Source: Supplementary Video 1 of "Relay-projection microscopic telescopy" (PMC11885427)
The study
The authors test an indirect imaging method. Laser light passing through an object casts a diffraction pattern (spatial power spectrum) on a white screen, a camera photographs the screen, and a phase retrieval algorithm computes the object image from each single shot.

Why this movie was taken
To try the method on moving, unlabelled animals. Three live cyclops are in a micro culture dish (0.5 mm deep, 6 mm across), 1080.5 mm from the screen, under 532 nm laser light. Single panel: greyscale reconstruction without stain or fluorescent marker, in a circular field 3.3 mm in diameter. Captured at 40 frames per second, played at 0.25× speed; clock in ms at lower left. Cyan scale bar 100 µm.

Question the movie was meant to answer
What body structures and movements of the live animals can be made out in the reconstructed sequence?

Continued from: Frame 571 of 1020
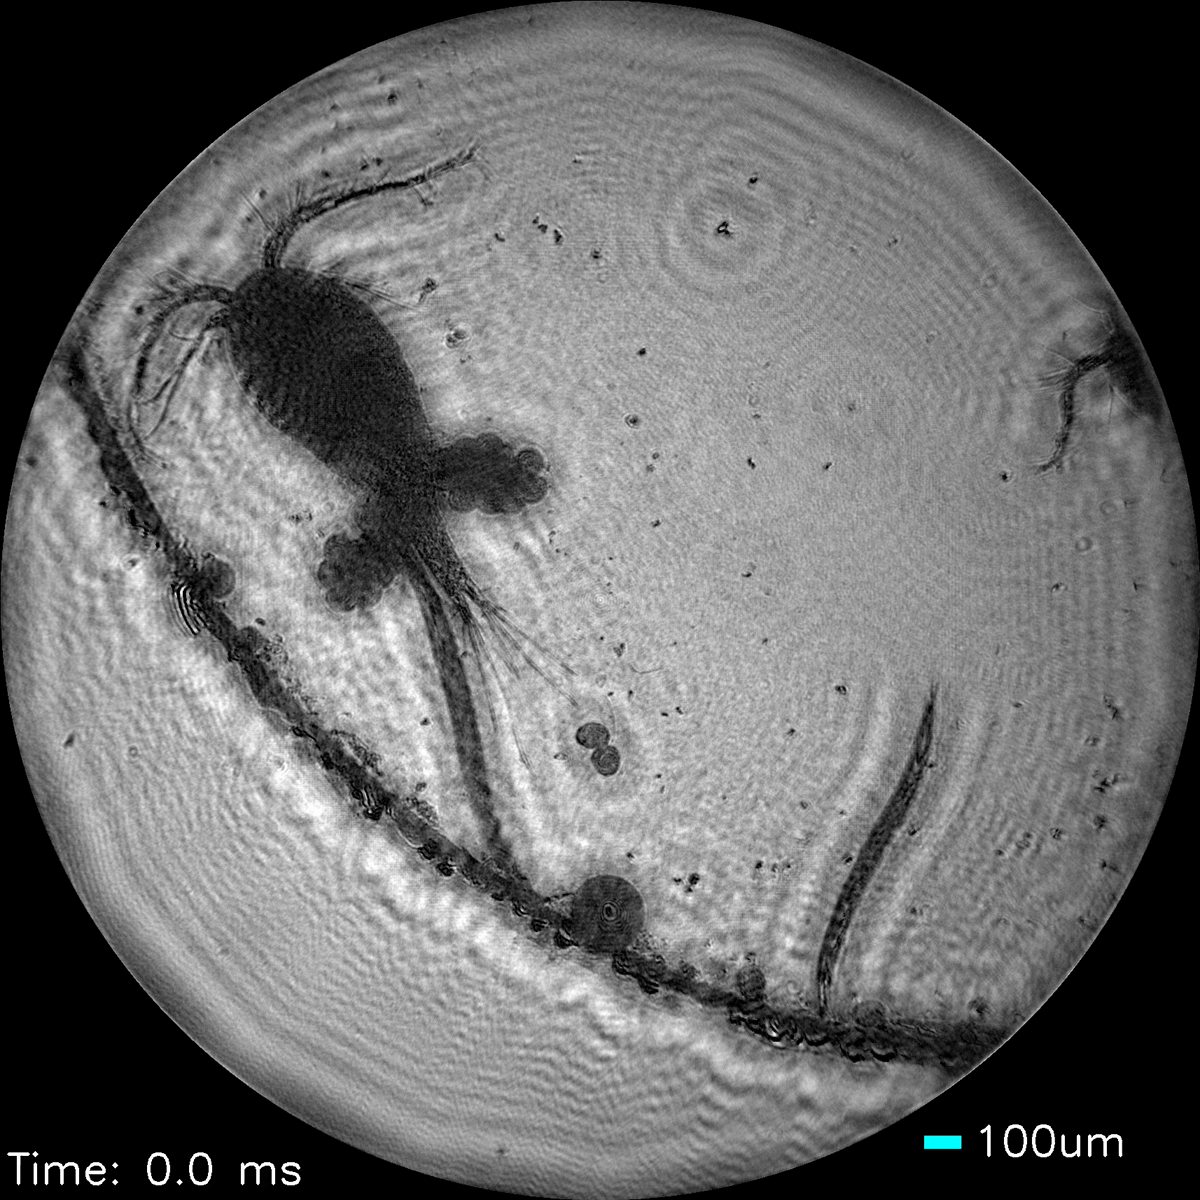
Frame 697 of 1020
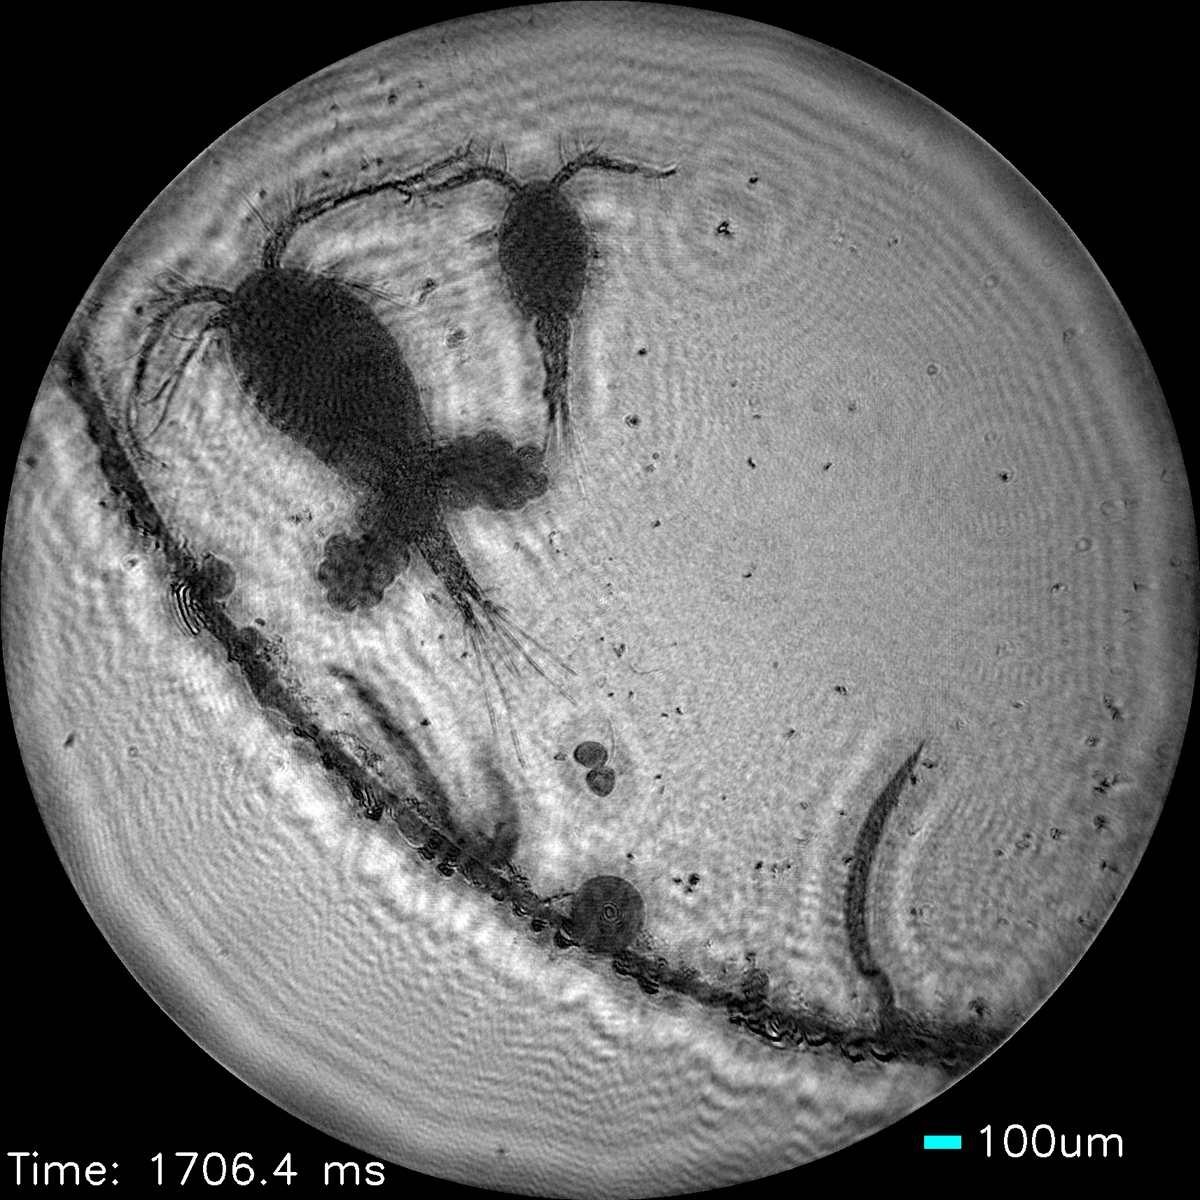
The smaller cyclops swims to the female, settles briefly across an egg sac, then leaves, while she shows no visible response. It enters by 569 ms, coasts, and hops about 0.5 mm between 0.8 and 1.06 s to stop just short of the sac. At 1219–1246 ms its first antenna overlaps the sac tip. Within the next 80 ms it leaps, rolls onto its side and curves its body over the sac with mouthparts and legs projecting toward it; from 1409 to 1517 ms it holds there almost motionless. By 1544 ms it has jumped off, and by 1625 ms it rests straight alongside her, turned about 90° from its approach. This sequence of antennal touch, leap and brief ventral hold fits a male trying a mate, but contact is not proved and a juvenile or chance collision remains possible. It carries no egg sacs.

The female's prosome shifts by less than 2 µm throughout; her sac only shakes briefly as the visitor leaps off, probably from its wake. She may be resting, confined or in poor condition.

Both *C. elegans* bend. The freer worm bends early, pauses nearly straight from about 0.25 to 0.6 s, then resumes with growing bends that travel from the band toward its free tip and carry the tip through a C-shape. Alternating body-wall muscle contraction probably drives this. The other worm swings off her urosome, then folds beside the band.

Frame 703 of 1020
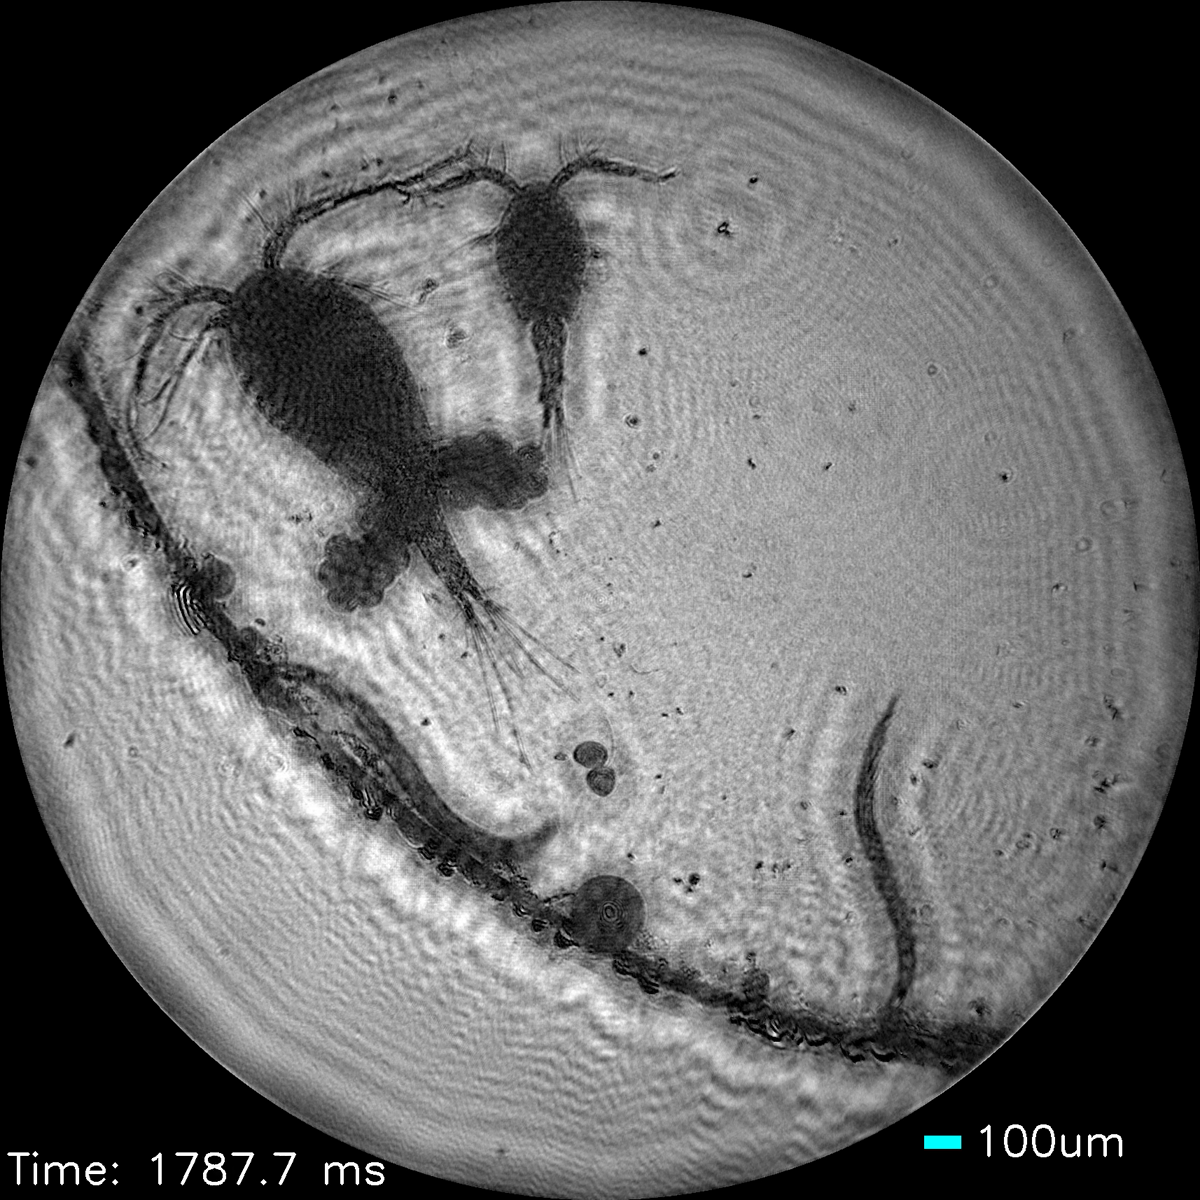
Both *C. elegans* are partway through swimming bends, while the cyclops pair rests. In 81 ms the freer worm changes from a single C-curve to a shallow S. Its bend shifts roughly 0.2 mm toward the free tip while an opposite bend forms near the band. This fits a wave of alternating dorsal and ventral muscle contraction travelling along the body, at about 2–3 mm/s. In other work, *C. elegans* in thin fluid sends fast waves longer than its own body (PMC4277086), so an S this shallow is expected. Forward-swimming *C. elegans* send such waves from head to tail, so the free, finely tapered tip is probably the tail and the head is probably at the band.

The other worm opens its tight fold: its hooked tip swings outward by about 0.2 mm as the rest bows along the band. The band may constrain it but does not stop its muscle activity.

The smaller cyclops shifts only slightly, its antennae still spread. One overlaps the female's antenna in projection, but neither animal grasps or flees.

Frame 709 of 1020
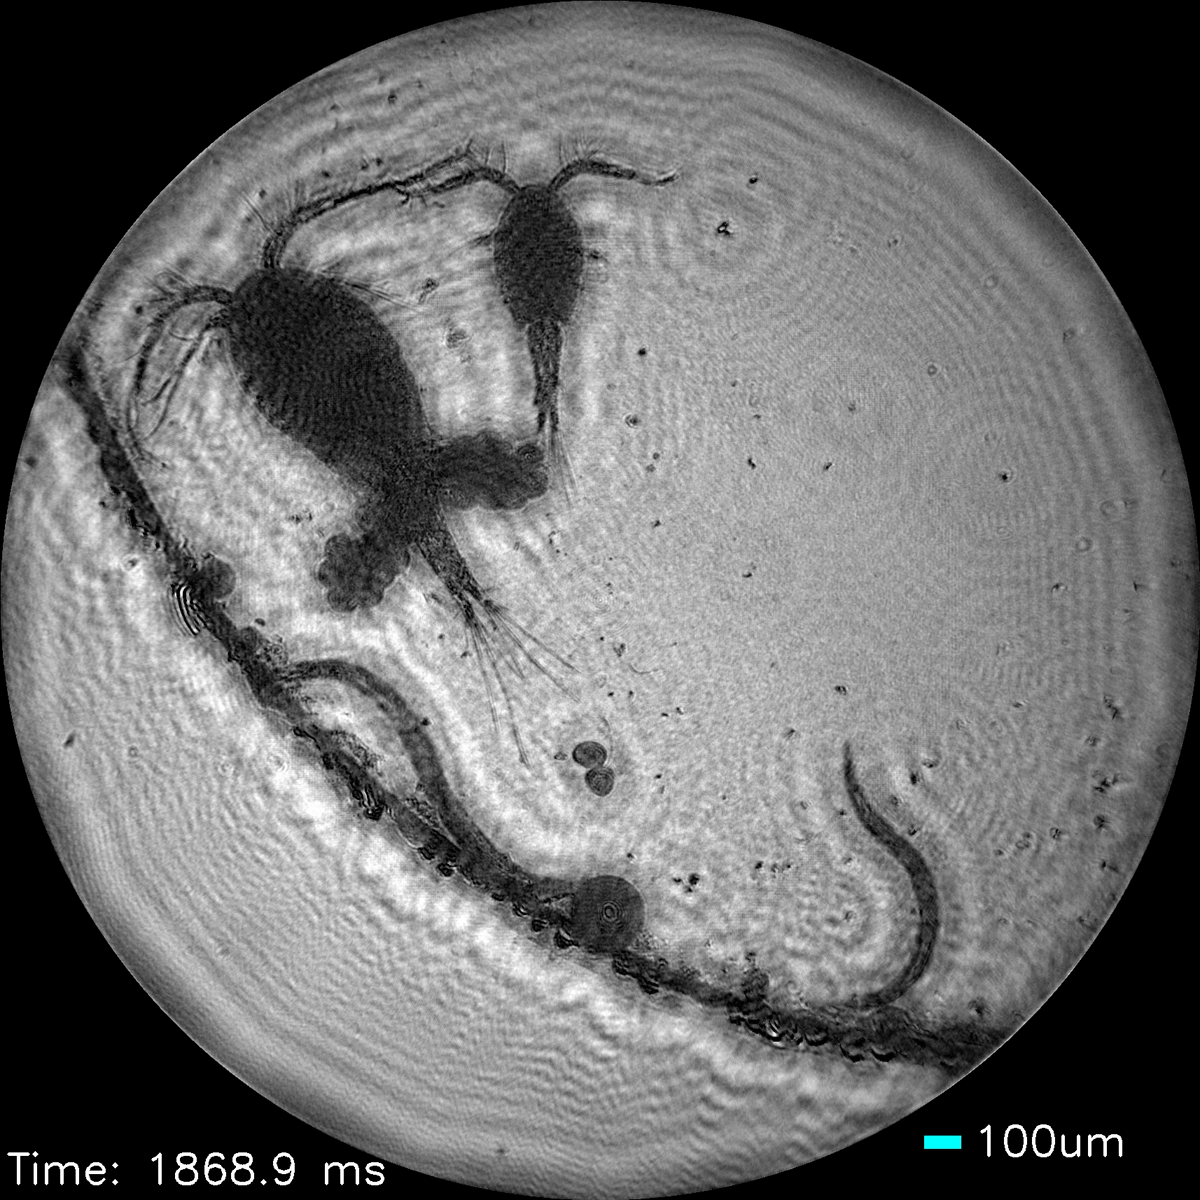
Both *C. elegans* continue their swimming bends, and the free worm's next bend supports a wave travelling away from the band. The opposite bend that had just formed near the band deepens and its crest advances roughly 0.1–0.2 mm up the body, about 2 mm/s, while the earlier bend shrinks toward the free tip. The muscles on the inside of the new bend are probably contracting as those across the body relax. The tip swings sideways and back toward the band by about 0.2 mm. Bends also change depth as they travel, so crest speed is only approximate, and the band may slow them.

The other worm reverses its outward swing. Its hooked tip straightens and sweeps toward the band, reaching the round body there in projection, while its middle arches away, leaving a clear gap. Both ends now lie at the band, but projection cannot show whether either is held there, and active muscle bending would give the same arch.

The smaller cyclops only drifts or tilts slightly and the female stays still, so neither reacts visibly to the thrashing worms.

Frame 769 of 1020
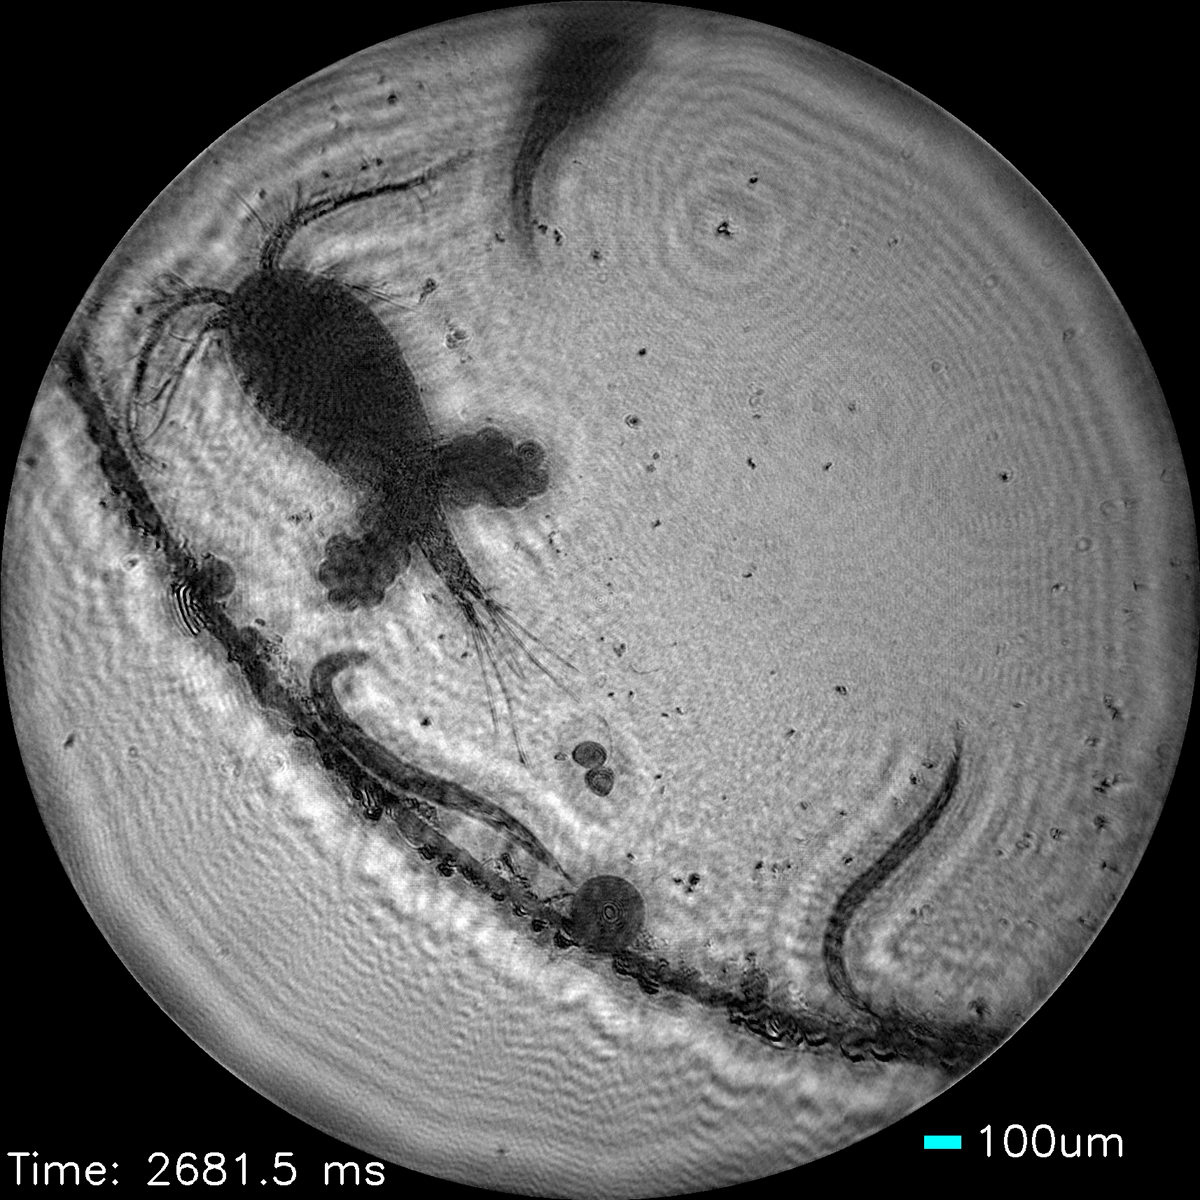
The smaller cyclops leaves the female in steps, and she still does not respond. At 1950 ms it pitches abruptly: for more than 100 ms its body looks short and round, with antennae spread and limbs fringing it, so it is seen nearly end-on well beyond the time of one leg stroke. By 2113 ms it lies flatter again, tilted with its head overlapping her antenna. Two headfirst jumps of about 0.25 mm each, near 2250 and 2360 ms, then carry it away, followed by slight backward drift, probably passive. At 2682 ms it is blurred, its urosome curved, and partly out of view. The female's antenna and sac are nudged as it goes, but her body stays fixed. This easy parting argues against a grasp.

The freer worm bends to one side, to the other and back between 2004 and 2546 ms. That is about 1.7 cycles per second, near the roughly 2 per second of healthy adults swimming in other work, though this movie has no worm far from the band for comparison. The other worm bends at a roughly similar pace. From about 2220 to 2300 ms both its ends are visible clear of the band, one blunt and hooked, the other tapered, so it is not anchored there.

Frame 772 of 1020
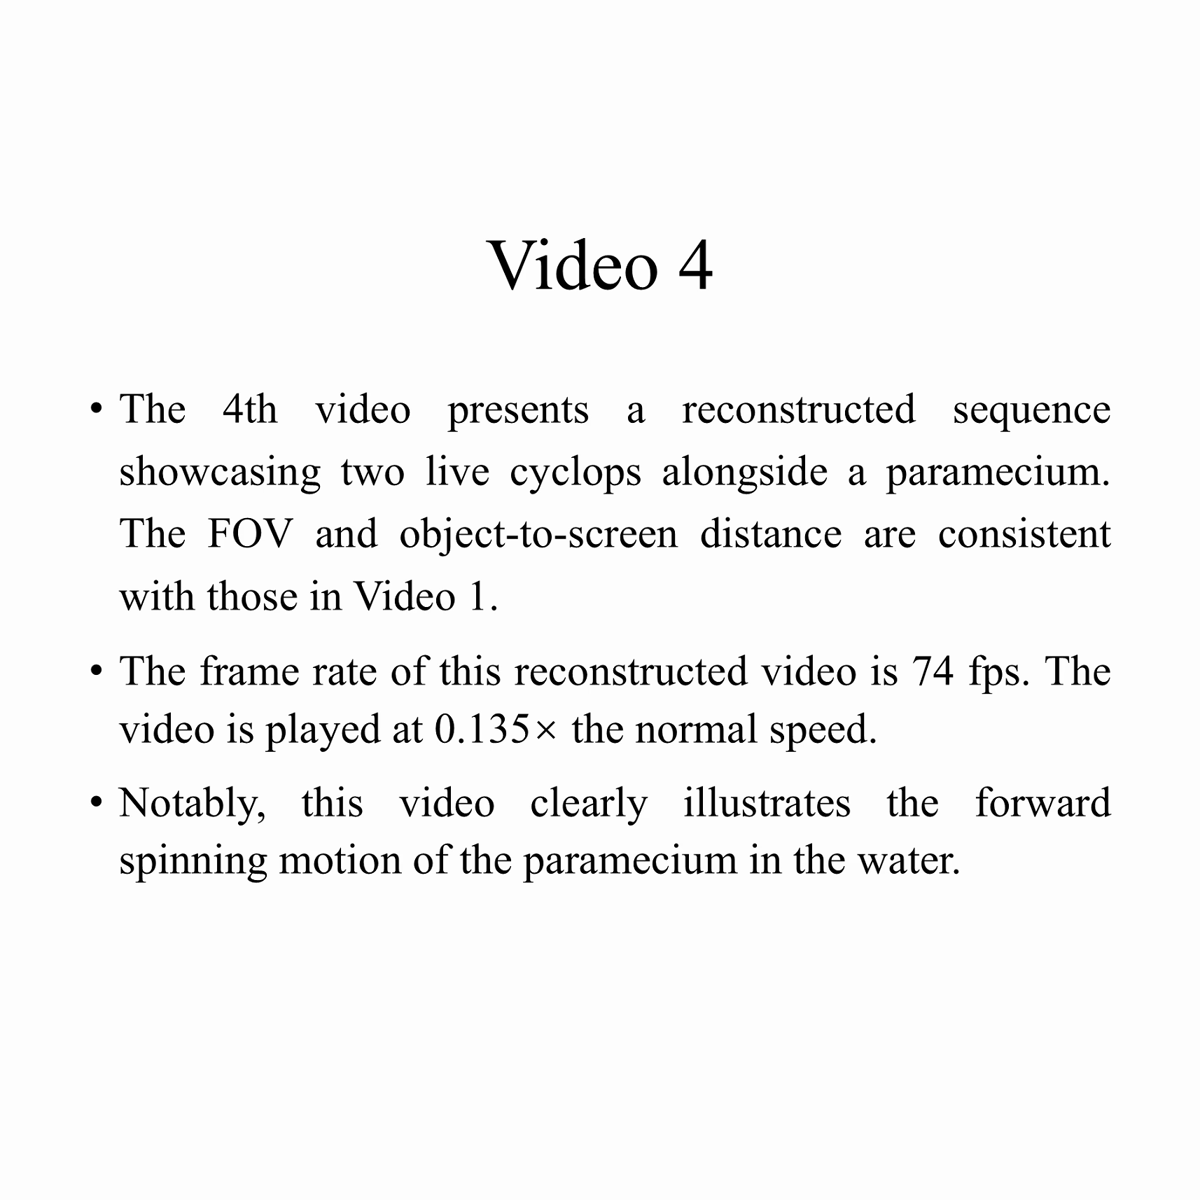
The worm sequence ends with the smaller cyclops partly out of view and the female still unresponsive, so whether it would have returned to her is unknown. A new card announces two live cyclops and a *Paramecium*, but no organism is visible yet.

*Paramecium* would bring a third kind of propulsion: one cell driven by thousands of cilia instead of muscle. In other work, these cilia beat obliquely in coordinated waves, so the cell spins about its long axis while advancing along a helix at roughly 1 mm/s. It would therefore take around 3 s to cross this field, and sampling at 74 frames per second should follow each turn. Spinning would probably show as the asymmetric oral groove swinging in and out of profile, while individual cilia are probably too thin to resolve.

Many cyclopoids eat ciliates, so an encounter could be informative. In other work, *Paramecium* backs away from a frontal touch when calcium entry reverses its ciliary beat.

